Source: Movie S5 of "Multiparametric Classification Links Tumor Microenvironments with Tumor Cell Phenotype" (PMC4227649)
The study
The authors image human MDA-MB-231 breast cancer cells growing as tumours in the mammary fat pad of living, anaesthetised SCID mice, using multiphoton microscopy, and study how the tumour surroundings relate to the way tumour cells move and to breakdown of the extracellular matrix.

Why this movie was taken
It is part of testing where matrix-degrading enzyme activity occurs relative to individual tumour cells. Tumour cells express cortactin-GFP (green; cortactin is an actin regulatory protein). Cyan is MMPSense 680, injected into the circulation; this probe is weakly fluorescent until cut by matrix metalloproteases (MMPs). Purple is collagen fibres, seen by second harmonic generation. Two panels, a and b, show separate fields chosen to represent two types of tumour cell motility. The caption gives a 3 h time lapse; several images were left out because of breathing artefacts, so time steps may be uneven. Frame interval and scale are not given for the movie, and no clock or scale bar is visible in the frames supplied.

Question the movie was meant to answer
Where does the MMPSense signal appear over time relative to the cortactin-GFP tumour cells in each field?

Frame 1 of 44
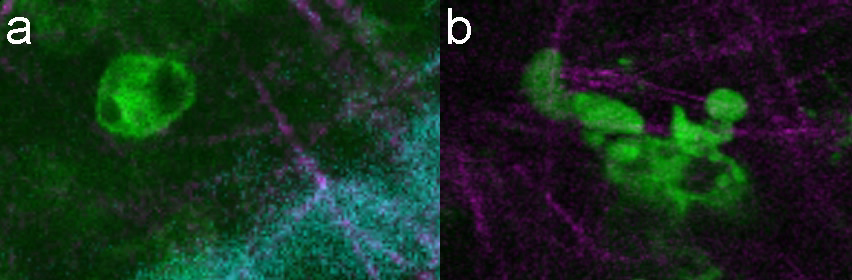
Breast cancer cells sit here in living mammary stroma, where movement depends on both their actin machinery and the collagen around them. Cortactin stabilises branched actin, and in other work it helps build invadopodia, protrusions that deliver MMPs to the matrix. Such cells may cut a path or squeeze through existing gaps. MMPSense, delivered from the blood, becomes fluorescent when MMPs cut it, so the movie can test whether proteolysis accompanies each kind of motility. The signal reports accumulated cleavage, and cut probe may drift from where it was made.

In field a, a lone, rounded tumour cell carries cortactin throughout its cytoplasm and along its rim, around two excluded spaces, the larger probably the nucleus. It shows no obvious protrusion. MMPSense is already active, but in the stroma away from this cell, in a diffuse zone overlapping branching collagen fibres. Its source is unclear: stromal cells such as macrophages, or tumour cells out of the plane, could supply the MMPs.

In field b, tumour cells form a contacting group, some elongated and some round, among several collagen fibres. No clear MMPSense signal appears there, which could mean little cleavage or poor probe delivery. One frame cannot yet show how either population moves.

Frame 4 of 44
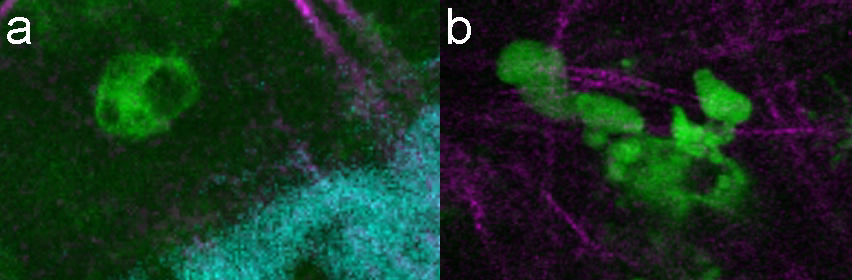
In field b, the tumour cell at the end of the group is moving outward. Over successive frames its broad, rounded front advances past a collagen fibre, while its dimmer rear stays overlapping the fibre and close to its neighbour. The cell on the opposite side changes from round to elongated, extending a blunt lobe. The neighbours between them barely shift, so this is individual cell movement rather than drift of the tissue. Actin assembly and actomyosin contraction probably drive it, though cortactin fills these cells too evenly to show where. MMPSense signal is still absent here, so movement has begun without detectable cleavage, consistent with cells using existing gaps, though poor probe delivery remains possible.

In field a, the tumour cell stays in place with only slight rim changes. The stromal MMPSense zone looks brighter and the fibre crossing it fades, but other fibres sharpen simultaneously. A focal shift could therefore explain both, and the fading is not evidence of collagen degradation.

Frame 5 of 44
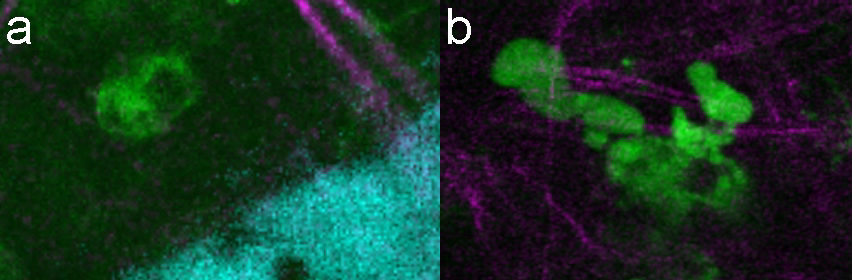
In field b, the cell at the far side of the group is reshaping its blunt lobe into a rounded knob joined to the body by a narrower neck, while the body stays put. The collagen strands reach the cell close to this neck, so it may be pushing through a gap. A pressure-driven, bleb-like bulge could look similar, and one step cannot separate them. The opposite end cell gains only slightly outward, with its rear still beside the fibre and its neighbour. MMPSense remains undetectable around both.

In field a, the tumour cell holds its position and rounded form, still without a protrusion or MMPSense signal of its own. The stromal MMPSense zone is brighter and fuller, but its edge pulls back in places and its dark gap shifts, while the cell dims and the paired collagen fibres sharpen. Together these suggest a slightly different tissue plane, so new cleavage cannot be inferred.

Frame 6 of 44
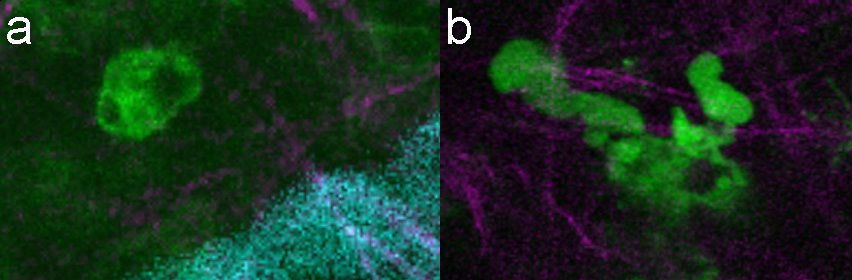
In field b, the far-side tumour cell is enlarging its knob and the link behind it. The narrow neck has thickened, making the cell a more continuous, bent column, while the body's far end holds its place. The body does not narrow or dim as the protrusion grows, and the cell's visible area rises by about 14% in this step. Cytoplasm is therefore probably entering this plane from a part of the cell above or below it, rather than simply draining forward out of the visible body; actin growth at the tip could drive the advance. The constriction was short-lived, so it gives little support to a tight collagen gap. The opposite end cell hardly advances, and MMPSense remains undetectable near the group.

In field a, collagen strands reappear across the MMPSense zone as its signal thins and the paired fibres fade. Collagen would not be lost and rebuilt this way between frames, so this strengthens the focal-shift explanation, and the weaker signal need not mean less proteolysis. The tumour cell brightens and shows both excluded spaces clearly again, but stays rounded, in place and apart from the MMPSense zone.

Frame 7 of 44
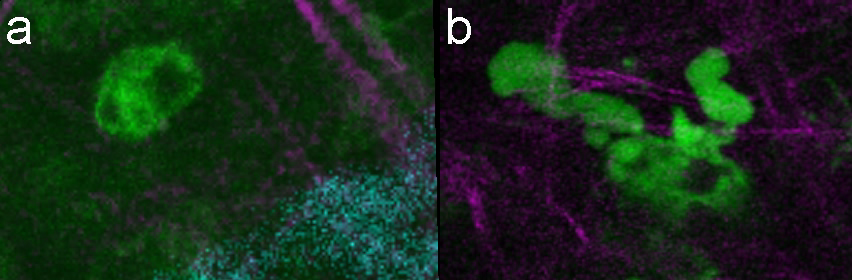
In field b, the far-side tumour cell is still enlarging its leading lobe. The knob has become broader and reaches slightly farther from the group, while the rear of the body stays put and the join remains thick with a notch on one side. This continues a steady gain: the cell's visible area is now about twice what it was when round, with no thinning of the base. Actin assembly may be pushing the front, but the added cytoplasm probably comes from a part of the cell outside this plane, so this could be a cell crawling into view as well as one lengthening in place. The opposite end cell and the neighbours between hardly change, and MMPSense remains undetectable around them all.

In field a, the tumour cell keeps its rounded form, both excluded spaces and its place, with no MMPSense at its rim. The stromal MMPSense falls to about half and the strands crossing it fade, while the paired fibres return. This reversal shows the sampled tissue plane is alternating, so the drop does not show that MMP activity fell; cut probe would also be expected to linger.

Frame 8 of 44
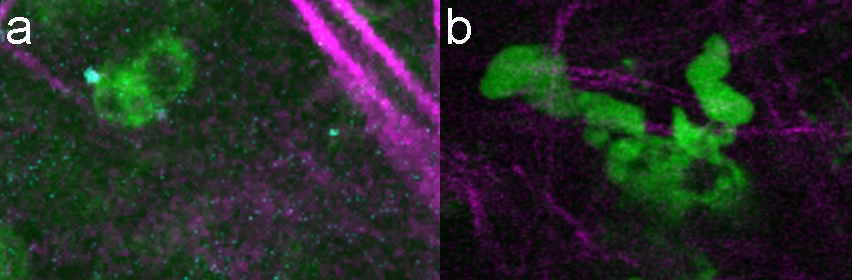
In field a, MMPSense appears at the tumour cell for the first time, as a compact bright spot against one edge with a fainter patch on the opposite side. Cut probe concentrated this tightly could mark local MMP activity, perhaps at an invadopodium. However, an adjacent macrophage or probe taken up into vesicles could look the same, and a similar small spot lies in the stroma away from the cell. The broad stromal zone vanishes as the cell comes to look smaller and two-lobed, which suggests another depth. The MMPSense and collagen channels also become about three times brighter in the background here while cortactin background hardly changes, so their gain was probably raised. Some of the collagen brightening and the fine speckle is therefore not biology, but the zone's loss is real for this plane, since it happens despite the higher gain. Whether the edge spot is new or newly in view depends on its persistence.

In field b, the far-side tumour cell pushes a narrower tip beyond its lobe while its base holds, strengthening the case for real protrusion. The opposite end cell elongates slightly outward. Neither shows MMPSense.

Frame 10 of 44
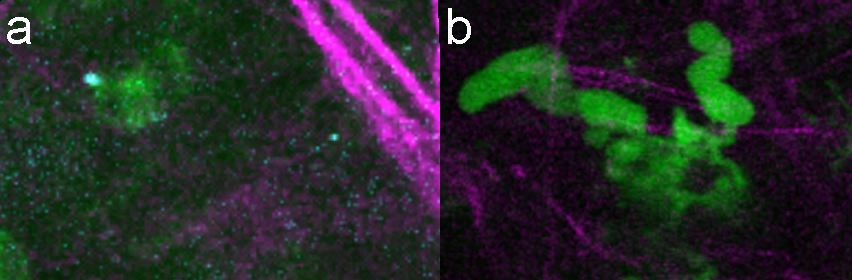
In field b, both end tumour cells extend while their rears hold. The cell by the crossing fibre narrows into a curved column as its front moves outward, mostly in the first step, while its dim rear stays beside its neighbour. The far-side cell swells its narrow tip into a rounded knob above a fixed base. Its earlier lobe keeps its place and outline while the new one forms beyond it, so the snake-like shape builds up lobe by lobe at the front rather than by bending of the whole body. The knob-and-neck shape therefore recurs, suggesting repeated protrusion, probably driven by actin assembly. The visible cell grows by about 14% over these two steps, so cytoplasm must be entering from outside this plane. MMPSense stays undetectable, so this reshaping continues without visible cleavage, though probe delivery is still untested.

In field a, the compact MMPSense spot persists at the tumour cell's edge, as do the faint opposite patch and the separate stromal spot, so these are real deposits rather than noise. The cell itself fades, probably leaving the focal plane, yet the edge spot stays bright. That leaves its link to the cell uncertain: an invadopodium remains possible, but so does a neighbouring stromal cell holding cut probe.

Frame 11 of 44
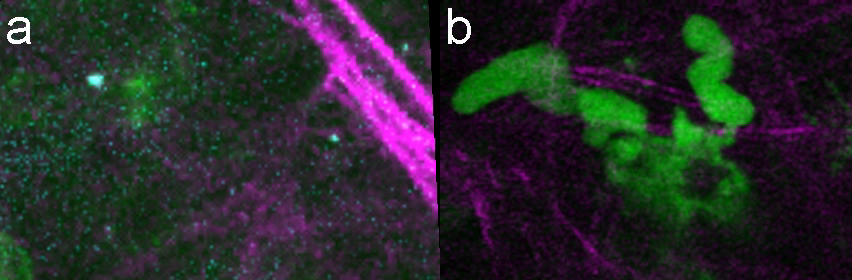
In field a, the compact MMPSense spot stays bright while the tumour cell beside it shrinks to a faint cortactin patch, now separated from the spot by a dark gap. The faint patch on the cell's opposite side is no longer distinct. The gap does not settle whether the spot belongs to the cell: a section through the cell's cap would leave just such a central patch, with its edge out of view. What it does show is that the spot lies in, or extends into, a plane where this cell has almost ended, which suits cut probe held in the matrix or in a stromal cell as well as a process from the tumour cell. The separate stromal spot also persists, so compact deposits do not require a visible tumour cell. The collagen bundle resolves into more strands with a side branch, probably because the tissue has shifted in depth, not because fibres were rebuilt.

In field b, the far-side tumour cell's newest neck thickens behind its advancing knob, above older lobes that keep their outline and a fixed base. The opposite end cell gains slightly outward. Neither shows detectable MMPSense.

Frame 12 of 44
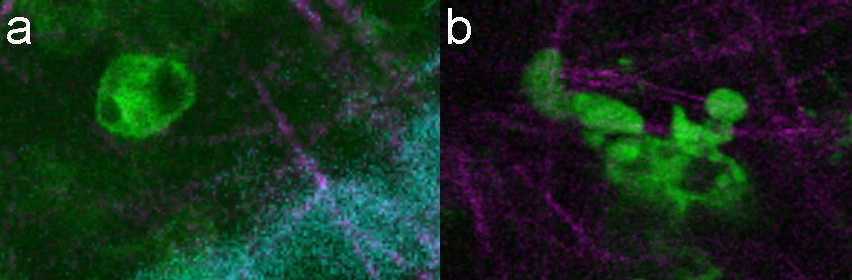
The tumour cells have not retracted here; the sequence has restarted. In one step both fields return exactly to the arrangement described at the opening. In field b the far-side cell is round again and the opposite end cell is short beside its fibre. In field a the rounded cell, its two excluded spaces and the broad stromal MMPSense zone all reappear. Independent cells and collagen would not reverse together, so this is not renewed proteolysis or matrix repair.

Start and end can now be compared directly. In field b, both fronts moved out by about 1.7 times the diameter the far-side cell had when round, while the central cells stayed put, with no detectable MMPSense throughout. The visible area of each end cell grew about 2.5-fold or more, too much for rearrangement of what was first in view, so part of each cell probably moved into the imaged plane as it extended. In field a, the cell did not travel, and the late compact MMPSense spot lies just outside where its rim is now, by about a tenth of a cell diameter or less. Cell-associated MMP activity therefore remains possible, provided the tissue has not shifted sideways.

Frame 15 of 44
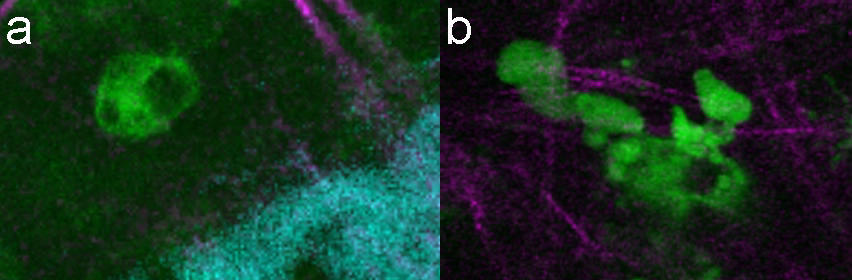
The tumour cells are repeating the opening steps because the movie is replaying them, so this agreement is not independent confirmation, but the order of events can be read more closely.

In field b, the two end cells protrude on different schedules. The cell by the crossing fibre gains most outward in the first two steps, then slows, while its dim rear keeps contact with its neighbour. The far-side cell first broadens, then pushes out a distinct lobe only in the last step. Such separate timing suggests that each cell drives its own protrusion, probably through actin assembly and contraction. The collagen beside the leading cell keeps its course, and no MMPSense appears, consistent with passing alongside fibres rather than cutting them.

In field a, the MMPSense zone becomes denser and the strands within it fade stepwise as the paired fibres strengthen, again fitting a drift in depth. Its border does not approach the stationary tumour cell, so nothing here identifies that cell as its source.

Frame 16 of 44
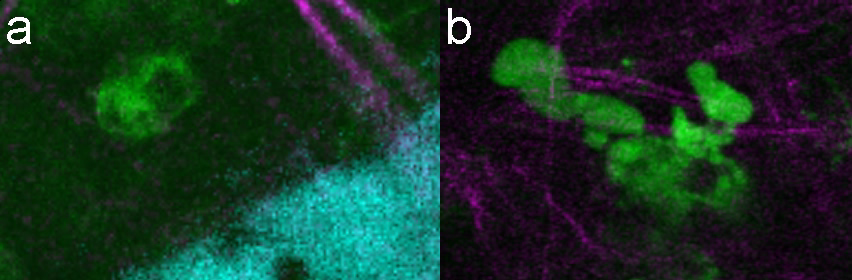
This step replays the one described at frame 5, so it adds detail rather than independent support.

In field b, the far-side tumour cell pinches its blunt lobe into a rounded knob above a narrower neck while its base stays in contact with the group, so the protrusion changes shape without the cell leaving. The base keeps its size and brightness as the lobe grows, so the lobe is not filled at the visible base's expense. The opposite end cell edges only slightly outward, with its dim rear still crossed by a collagen fibre and still joined to its neighbour. That rear hardly changes in brightness while the neighbour dims a little, so the two look more continuous without any sign of cytoplasm flowing backward. Neither end cell has detached, and no MMPSense appears beside them or the fibre.

In field a, the MMPSense zone fills in and its dark gap shifts as the stationary tumour cell dims and the paired fibres sharpen. The zone's border hardly moves toward the cell, so the brightening gives no evidence of cleavage at its surface.

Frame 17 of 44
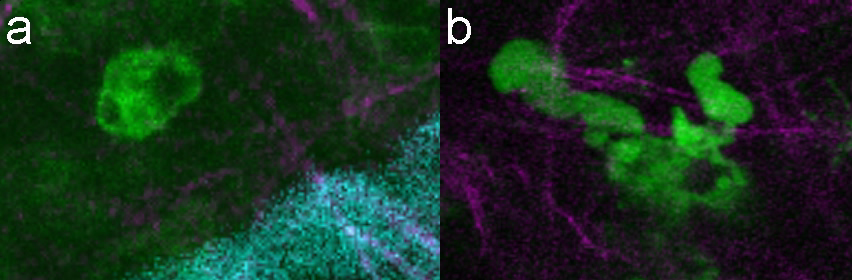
The stroma in field a holds cut MMPSense and collagen fibres together. This step replays the one described at frame 6, but it shows that at least two strands run through the zone with MMPSense at about the same level on them as immediately beside them. The probe is neither concentrated on these fibres nor cleared from paths along them, so it looks spread through the space they cross. MMP activity here therefore need not mean that fibres are lost. In other work MMPSense 680 reports mainly MMP-2, -9, -12 and -13 (PMC10387868), and fibrillar collagens are not substrates of the gelatinases MMP-2 and -9 (PMC3024946); cut probe may also simply settle in the matrix. The zone thins as the tumour cell brightens and regains both excluded spaces, again fitting a change in depth, and the cell's rim stays free of MMPSense.

In field b, the far-side tumour cell thickens its neck into a bent column while its base holds undiminished, probably as cytoplasm enters from outside this plane. The opposite end cell hardly advances. No MMPSense is detectable near either cell.

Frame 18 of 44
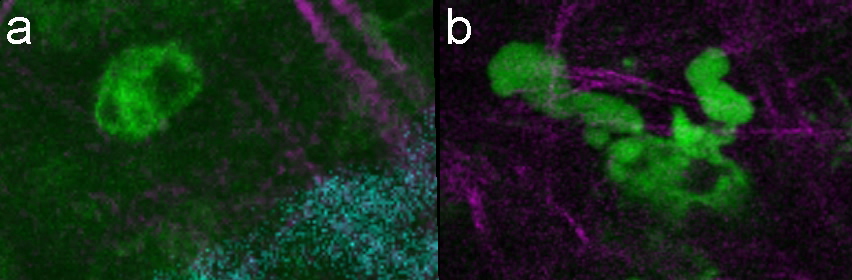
In field b, the far-side tumour cell is enlarging its protrusion without pulling away: its outer lobe becomes fuller and reaches slightly farther, while the base keeps its place beside the group. The notch between lobe and base remains. The cell's visible area rises by about a tenth with no loss from the base, so the incoming cytoplasm probably comes from a part of the cell outside this plane rather than from the visible rear. This replays the frame 7 step. The opposite end cell and central neighbours hold still, and no MMPSense appears around any of them.

In field a, the tumour cell keeps its shape and both excluded spaces while the stromal MMPSense thins and the strands inside it fade. The thick collagen pair now runs down to the zone, where only sparse MMPSense overlaps its lower end. The bundle and the densest cut probe therefore probably lie at partly different depths. A blank strip at the field's edge suggests the image was realigned for tissue motion, so the thinning is not evidence of falling MMP activity.

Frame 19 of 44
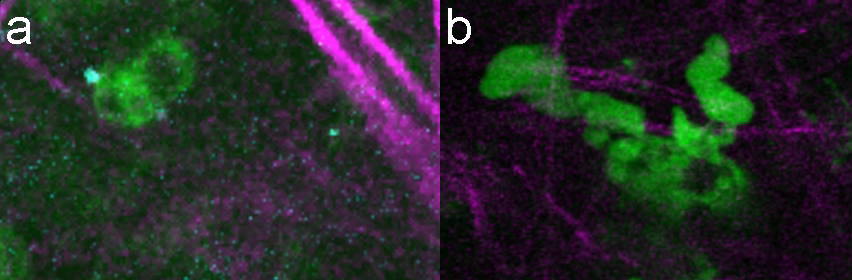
The tumour cell in field a now has compact MMPSense deposits at its edge, in a replay of the frame 8 step. The brighter one lies on the outer margin of the cytoplasm-rich lobe, opposite the lobe that holds the larger excluded space, and close to where a faint collagen strand reaches the cell. That placement would suit MMP activity at a cell-matrix contact, but a macrophage on the strand, or cut probe caught there, would fit too. The deposit is too bright in the merged image to tell whether cortactin is concentrated beneath it, so it can be neither called an invadopodium nor excluded as one. The thick collagen bundle stands out as straight fibres with only scattered speckle on it, and the broad MMPSense zone is gone even though gain seems to have been raised. This supports the two lying at different depths, and means dense collagen alone does not bring strong MMPSense signal.

In field b, the far-side tumour cell extends a narrower tip from its lobe while its base holds. The opposite end cell lengthens slightly past its fibre, still joined to its neighbour. Neither shows MMPSense.

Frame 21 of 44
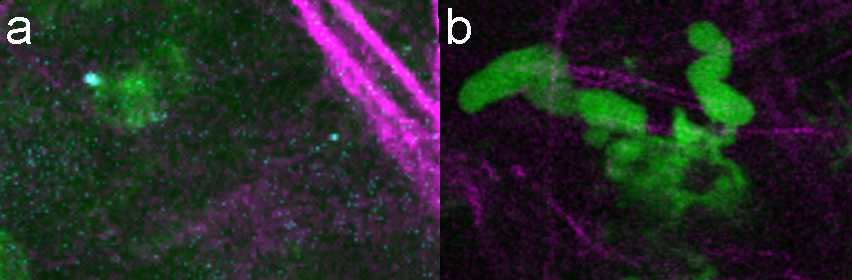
In field b, the far-side tumour cell keeps its base still while its narrow tip swells into a rounded knob and leans toward the other end cell. Each lobe now points a different way from the one below, and the older lobe keeps its outline, so the zigzag body may record successive protrusions that changed direction, perhaps as the tip finds gaps between fibres, although no visible strand clearly guides it. The opposite end cell lengthens and slims, mostly in the first step. Its rear remains at the crossing fibre, so it is stretching more than relocating. This replays the frame 10 sequence, still without detectable MMPSense.

In field a, the tumour cell's lobe around the larger excluded space and the faint strand near its opposite edge fade, yet the compact MMPSense deposit stays bright beside the cell. The deposit therefore extends into, or lies in, a slightly different plane, and a contact with that strand stays unproven. It keeps a constant distance from the small stromal deposit, so both are carried along with the tissue rather than moving through it. A stationary stromal cell holding cut probe remains plausible, as does cell-associated MMP activity.

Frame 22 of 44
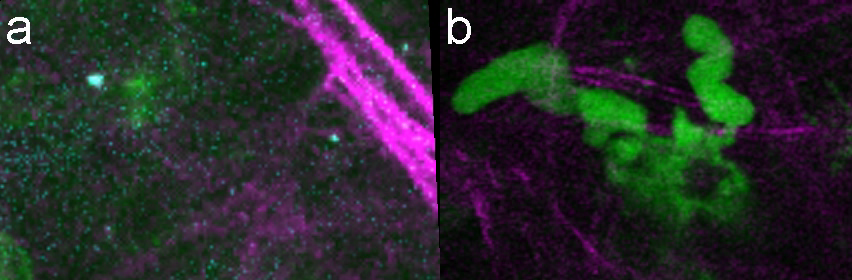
In field a, the compact MMPSense deposit outlasts the tumour cell beside it. The cell shrinks to a small cortactin patch with a dark gap between them, replaying the frame 11 step. Meanwhile a second, rounded cortactin-positive cell at the field's corner, which came into view together with the compact deposits at frame 19, stays visible, and the collagen bundle resolves into extra strands with a side branch. One cell fading while another persists points to a change in depth, not to a general loss of cortactin signal. The second cell has no compact deposit in the part that is visible, while one small deposit persists near the bundle, away from any visible tumour cell. MMPSense hotspots therefore don't simply follow cortactin-GFP cells, and stromal cells holding cut probe would explain them, though tumour cells out of plane could too.

In field b, the far-side tumour cell thickens its newest neck behind the knob, above older lobes and a base that keep their outline, as more of the cell probably enters this plane. The opposite end cell gains slightly outward. Both continue without detectable MMPSense.

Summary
Breast cancer cells in living stroma move by extending a front, probably through actin assembly and contraction, and may either squeeze along existing gaps or cut matrix with MMPs. The movie is one 11-frame sequence shown four times without change (frames 1-11, 12-22, 23-33 and 34-44), so only the first pass is evidence. If one pass covers the captioned 3 h, steps average roughly 18 min, though they may be uneven.

In field b, the two end cells extended outward while their rears stayed with the group, each front gaining about 1.7 times the diameter of the far-side cell when round. The cell by the crossing fibre advanced early (frames 1-4), then lengthened again (frames 8-11). The far-side cell went from round to lobed, then formed a second knob by frame 10, giving a zigzag column whose older lobes stayed in place. Each cell's visible area grew about 2.5-fold or more while its rear did not shrink, so part of each cell probably entered the imaged plane. Central neighbours hardly moved.

In field a, a rounded cell stayed put, with a broad stromal MMPSense zone 1.2 to 1.4 cell diameters away (frames 1-7). From frame 8 the zone was gone and a compact deposit appeared at the cell's edge. Simultaneous changes in the cell, a neighbouring cell and collagen point to a depth shift. The MMPSense and collagen background also rises about threefold there, so gain was probably raised and brightness cannot be compared across frames 7 and 8.

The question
Partly. In field b, MMPSense stays undetectable around the protruding cells throughout (frames 1-11), so they extend without visible cleavage. That field shows not even background in this channel, and probe delivery is unproven, so weak cleavage could be missed. In field a, the signal is first stromal and separate from the tumour cell (frames 1-7), then compact at its edge (frames 8-11), where it outlasts the cell's cortactin signal. The edge deposit is not just an effect of higher gain, because its site was at background before, but it may only have come into the plane. The contrast is consistent with matrix cleavage accompanying the stationary cell rather than the protruding ones. However, changing depth and a similar deposit away from visible tumour cells prevent assigning the MMP activity to that cell, and one field of each type cannot establish a rule.

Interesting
The far-side cell in field b twice forms a knob and neck, with the neck thickening afterward (frames 5-7 and 10-11), and finished lobes then hold their outline. This could be successive protrusions changing direction, blebbing, or a cell crawling in from another depth. I am fairly sure of the shapes and of the growth in visible area, but not of the mechanism. Faster volume imaging with an F-actin or myosin reporter, plus ROCK or Arp2/3 inhibition, would separate them.

MMPSense and collagen do not track each other in field a: the signal is the same on strands as beside them (frames 1, 2 and 6), and the thick bundle carries almost none (frames 8-11). The probe reports mainly MMP-2, -9, -12 and -13 (PMC10387868), and fibrillar collagens are not substrates of the gelatinases among these (PMC3024946); cut probe may also accumulate away from its source. Confidence is low to moderate because depth changes. Z-stacks with cleaved-collagen staining and MMP inhibitors would test this.

Compact MMPSense deposits occur both at the tumour cell's edge and away from visible tumour cells (frames 8-11). The edge deposit is too bright in the merged image to tell whether cortactin is enriched there. Macrophages holding cut probe are plausible, but this is a guess. Macrophage labelling or depletion, with separate channels and an invadopodium marker such as Tks5, would distinguish them from tumour-cell MMP activity.

